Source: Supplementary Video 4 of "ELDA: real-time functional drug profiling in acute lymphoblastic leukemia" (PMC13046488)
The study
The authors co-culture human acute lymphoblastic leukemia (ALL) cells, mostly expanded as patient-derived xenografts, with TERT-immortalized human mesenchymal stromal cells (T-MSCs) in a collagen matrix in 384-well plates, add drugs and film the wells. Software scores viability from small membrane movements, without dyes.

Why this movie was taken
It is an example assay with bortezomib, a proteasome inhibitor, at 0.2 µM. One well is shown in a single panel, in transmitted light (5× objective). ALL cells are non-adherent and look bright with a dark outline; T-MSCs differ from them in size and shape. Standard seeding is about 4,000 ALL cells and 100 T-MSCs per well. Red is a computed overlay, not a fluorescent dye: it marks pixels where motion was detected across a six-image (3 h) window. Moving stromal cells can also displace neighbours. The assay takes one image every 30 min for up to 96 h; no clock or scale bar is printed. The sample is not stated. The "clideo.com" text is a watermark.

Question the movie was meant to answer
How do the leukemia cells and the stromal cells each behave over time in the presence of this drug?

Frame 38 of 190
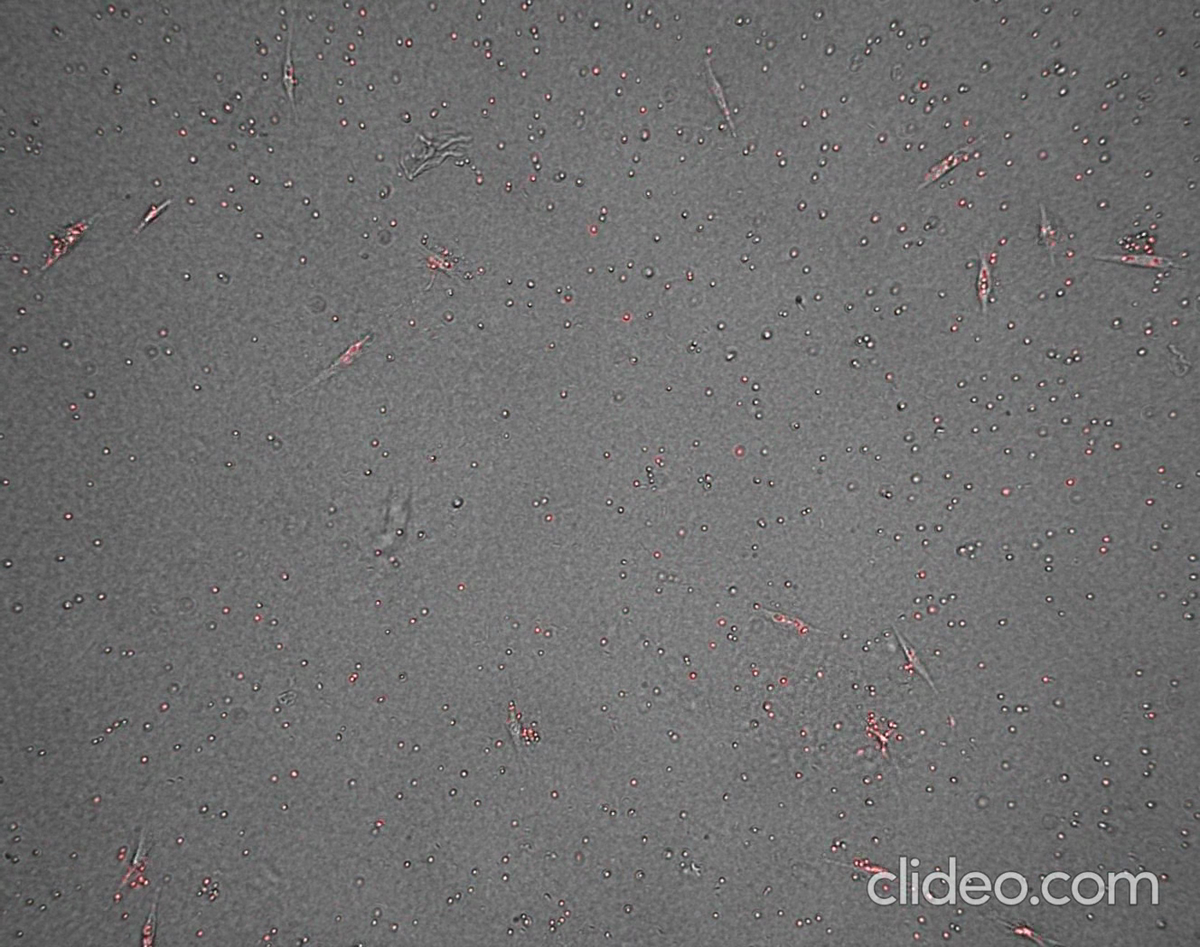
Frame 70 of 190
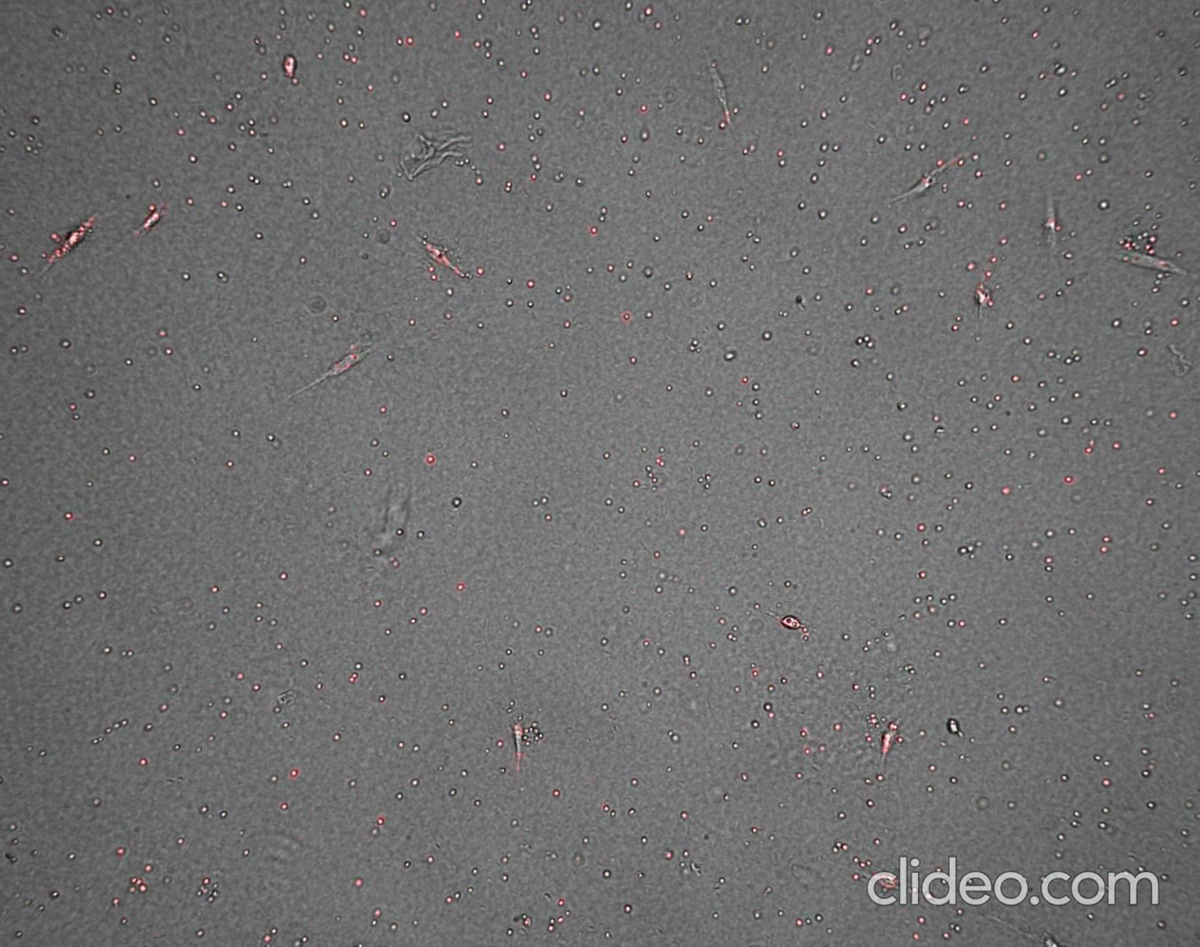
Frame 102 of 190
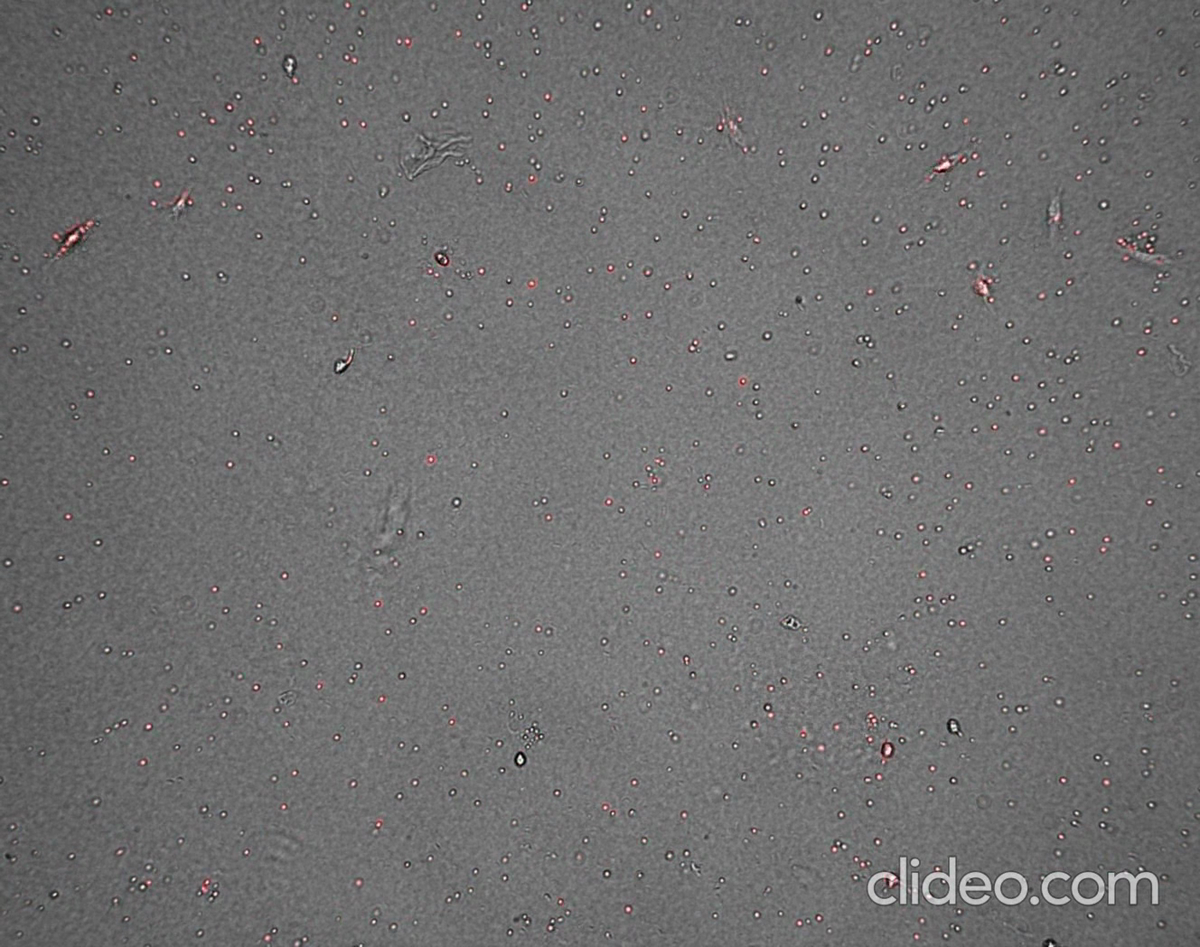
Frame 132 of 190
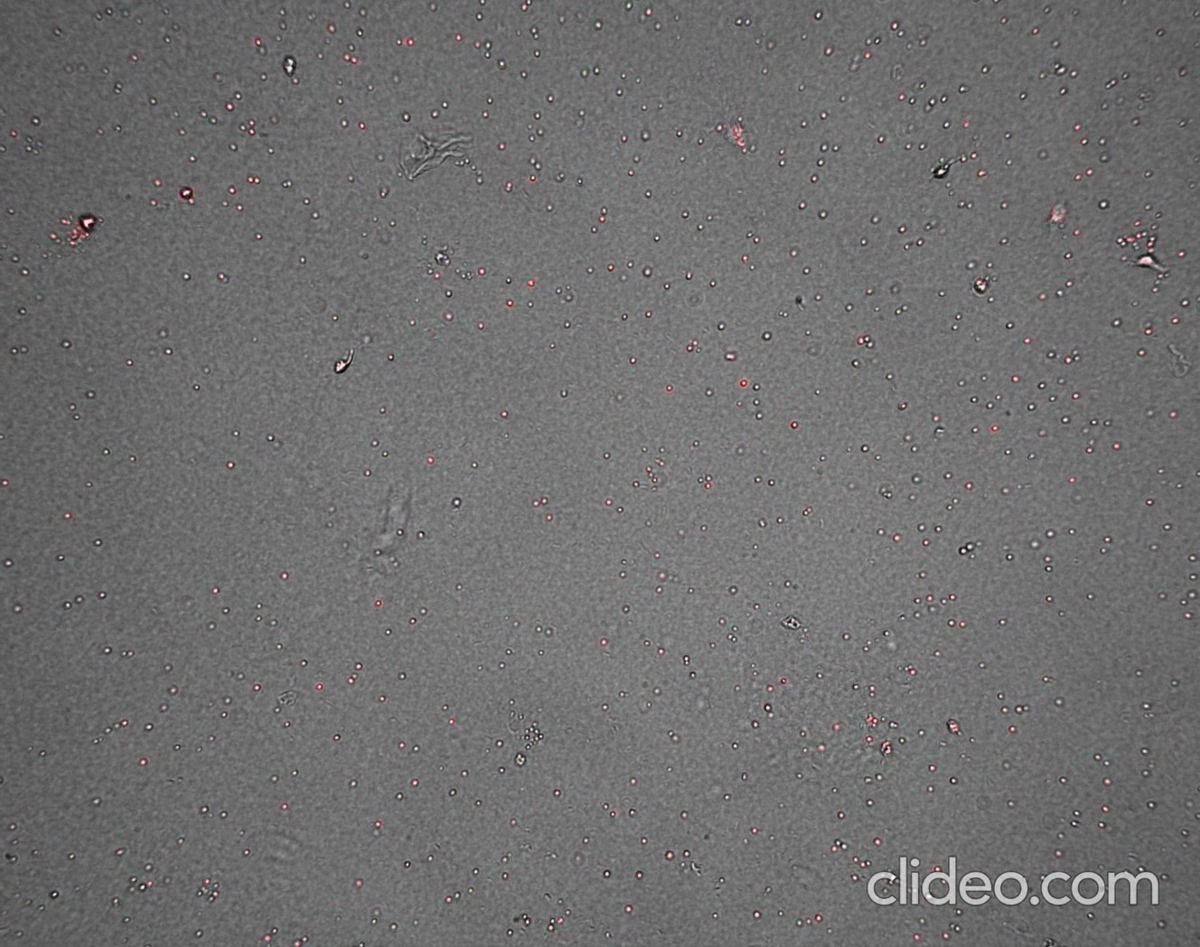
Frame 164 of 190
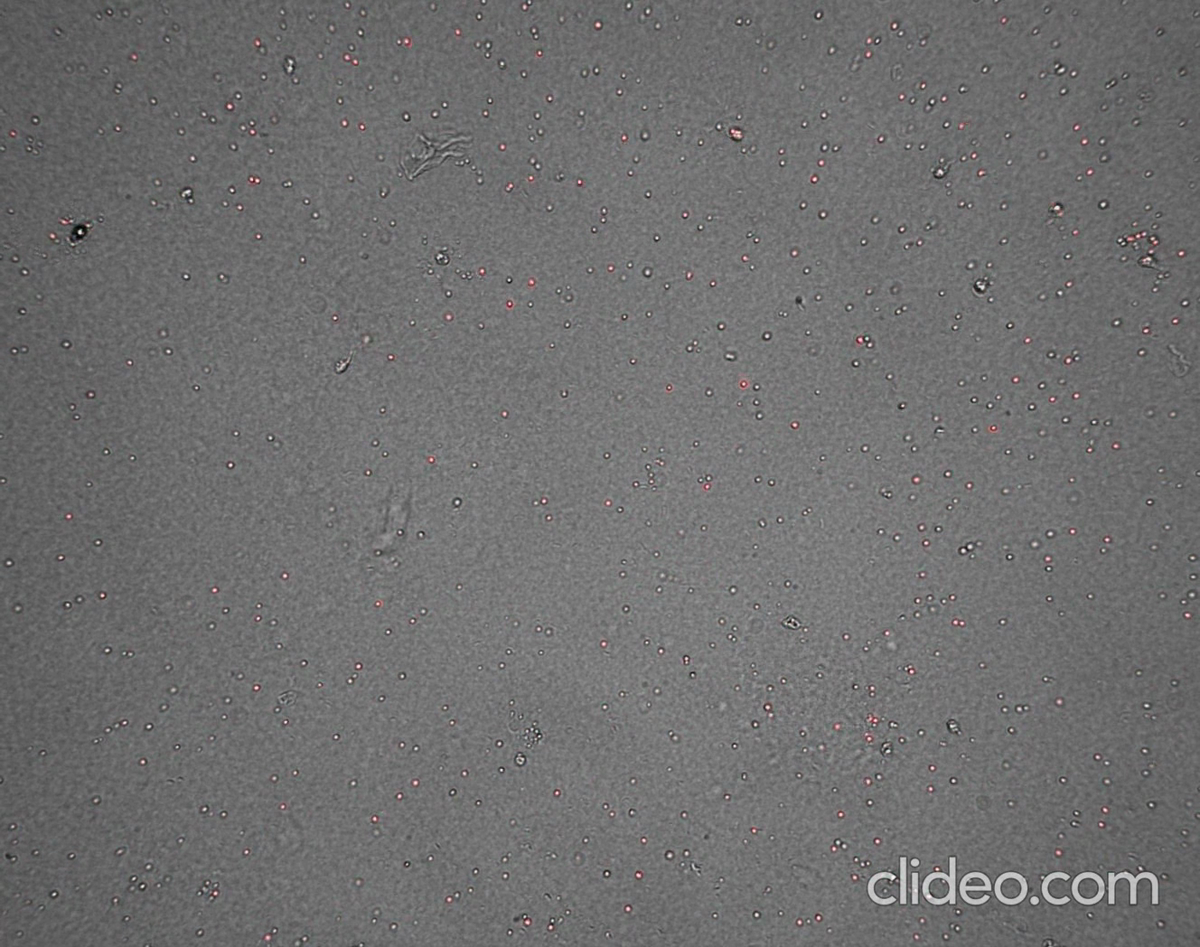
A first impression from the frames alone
One blast keeps moving in place for about 75 h while its immediate neighbours stay silent. The frames show this body ringed in essentially every sampled frame from 38 to 190, at nearly the same position. The blasts in the column just below it remain unmarked and fixed over the same period. Those neighbours share its gel, focus and illumination, so they act as an internal control against local vibration or detection noise. Inference: it could be a non-migrating, drug-tolerant survivor that has lost crawling but kept cortical activity. A loosely held corpse wobbling in a gel pocket is the main alternative. Bortezomib would usually be expected to kill sensitive blasts well before this time, so a steady survivor would matter for relapse.

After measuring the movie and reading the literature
Dead leukemia cells may rattle, score alive
One leukemia cell marked as moving for the whole four-day bortezomib film is probably a shrunken dead cell rattling in a gel pocket rather than a drug survivor, although no death dye was used to prove it.

No death dye or regrowth test exists for this well, so whether the body is alive cannot be proven.

What the first reader saw is real. One blast is marked in 190 of 190 frames, while the three blasts below it are marked in at most 0.7% of frames 38-190. Drift is at most 0.1 px. It is not a lone case: 18 objects are marked in at least 95% of frames 38-190.

The suggested meaning, a drug-tolerant survivor, is not supported. In three of five time windows the body moves like a loose particle in a small pocket: steps reverse and displacement does not build up. Marked bodies in the viable well of Video 1 wander, and only 7 of 149 there are caged, against 22 of 47 here and 35 of 71 in the idarubicin well. The body also shrank early (44 to 33-37 px), and its shape is steadier than in most equally mobile bodies of the viable well (57 of 67).

Its neighbours in kind support this by analogy. Of 47 late marked movers in this well, 34 had been present but silent for at least 9.5 hours, against 11 of 149 in the viable well. Silence is not proof of death, though, and the body in question was never silent.

Several results go against my reading. In frames 13-37 and 76-110 the motion is not cleanly caged. Shape varies more than in typical caged bodies (0.35 against 0.13). Caged motion does not neatly predict a steadier shape in this well, where step-matched groups are only 3 and 4 bodies. This body's steps grew five-fold, but loosening is not general: of 145 bodies chosen on early motion only 26 moved more late. An earlier 22 of 22 came from picking late movers. I put a corpse at about 78%. A thermal cause and a widening pocket are untested.

The paper states that movement ceases at death and warns that stromal cells can push dead blasts. Its Fig 5 places bortezomib LD50 values well below the 0.2 µM used, so widespread death is expected. What remains new is modest: candidate dead cells that move without visible stromal contact, shown in detail for one body. The caged class gives about 20% of late red area, about 1.6% of the starting signal. It is a possible small false-positive source, of little weight for relapse.

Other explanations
1. Drug-tolerant living blast with cortical activity: about 18%. For: never silent; registered outline residual 8.4-15.7 against 2.8-11 in neighbours from f38; two windows not cleanly caged; 10/67 step-matched bodies in the viable well have shape as steady. Against: obvious rattlers o0 and o10 have similar residuals (7-14); caged motion is rare in the viable well (7/149). Silence then motion could also mean quiescence, since silent is not proven dead.
2. Common stage or fluid shaking: pairwise step correlation among 22 caged bodies is 0.015, null 0.000 +/- 0.008, so small at most; independent shaking in each pocket cannot be separated from thermal motion.
3. Stromal pushing, the paper's known artefact: unlikely for this body, which is far from visible T-MSCs. Not measured body by body for the other 46 late movers.
4. Drift, focus, noise: excluded as the main cause for this body by still neighbours and drift <=0.1 px.

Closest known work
PMC13046488 (opened; source, nearest): dead blasts flagged alive because they are displaced, by stromal cells. Left as new: candidate corpses moving in place with no visible stromal contact, and remarking after silence.
PMC7349263 (opened, passages only): time-lapse of chemotherapy-treated B-ALL; treated cells have lower motility and stay near their start. Passages read do not analyse passive motion of dead cells.
PMC7569880 (abstract only): simulated tracers in polymer networks show subdiffusion and hopping; no cells.
PMC7888921 (abstract only): active versus passive matrix fluctuations; not dead cells.
The EMMA papers cited by the source were not found, so whether they describe this is unknown.

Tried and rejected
Uniqueness: rejected. Common shaking: not supported. General increase of rattling with time: rejected; 26/145 early movers and 335/717 of all bodies moved more late, so the 22/22 of a check is a selection effect. Registered residual as a live/dead test: inconclusive. Step-matched shape test: only weakly separates; the step-matched bortezomib groups are 3 caged and 4 non-caged, and the non-caged median (0.25) is lower than the caged (0.35), against a simple caged = rigid rule. A check returned nothing and was redone. The tracker loses fast or vanishing bodies and identity over 190 frames was not checked by eye. Cutoffs were set after seeing first tracks.

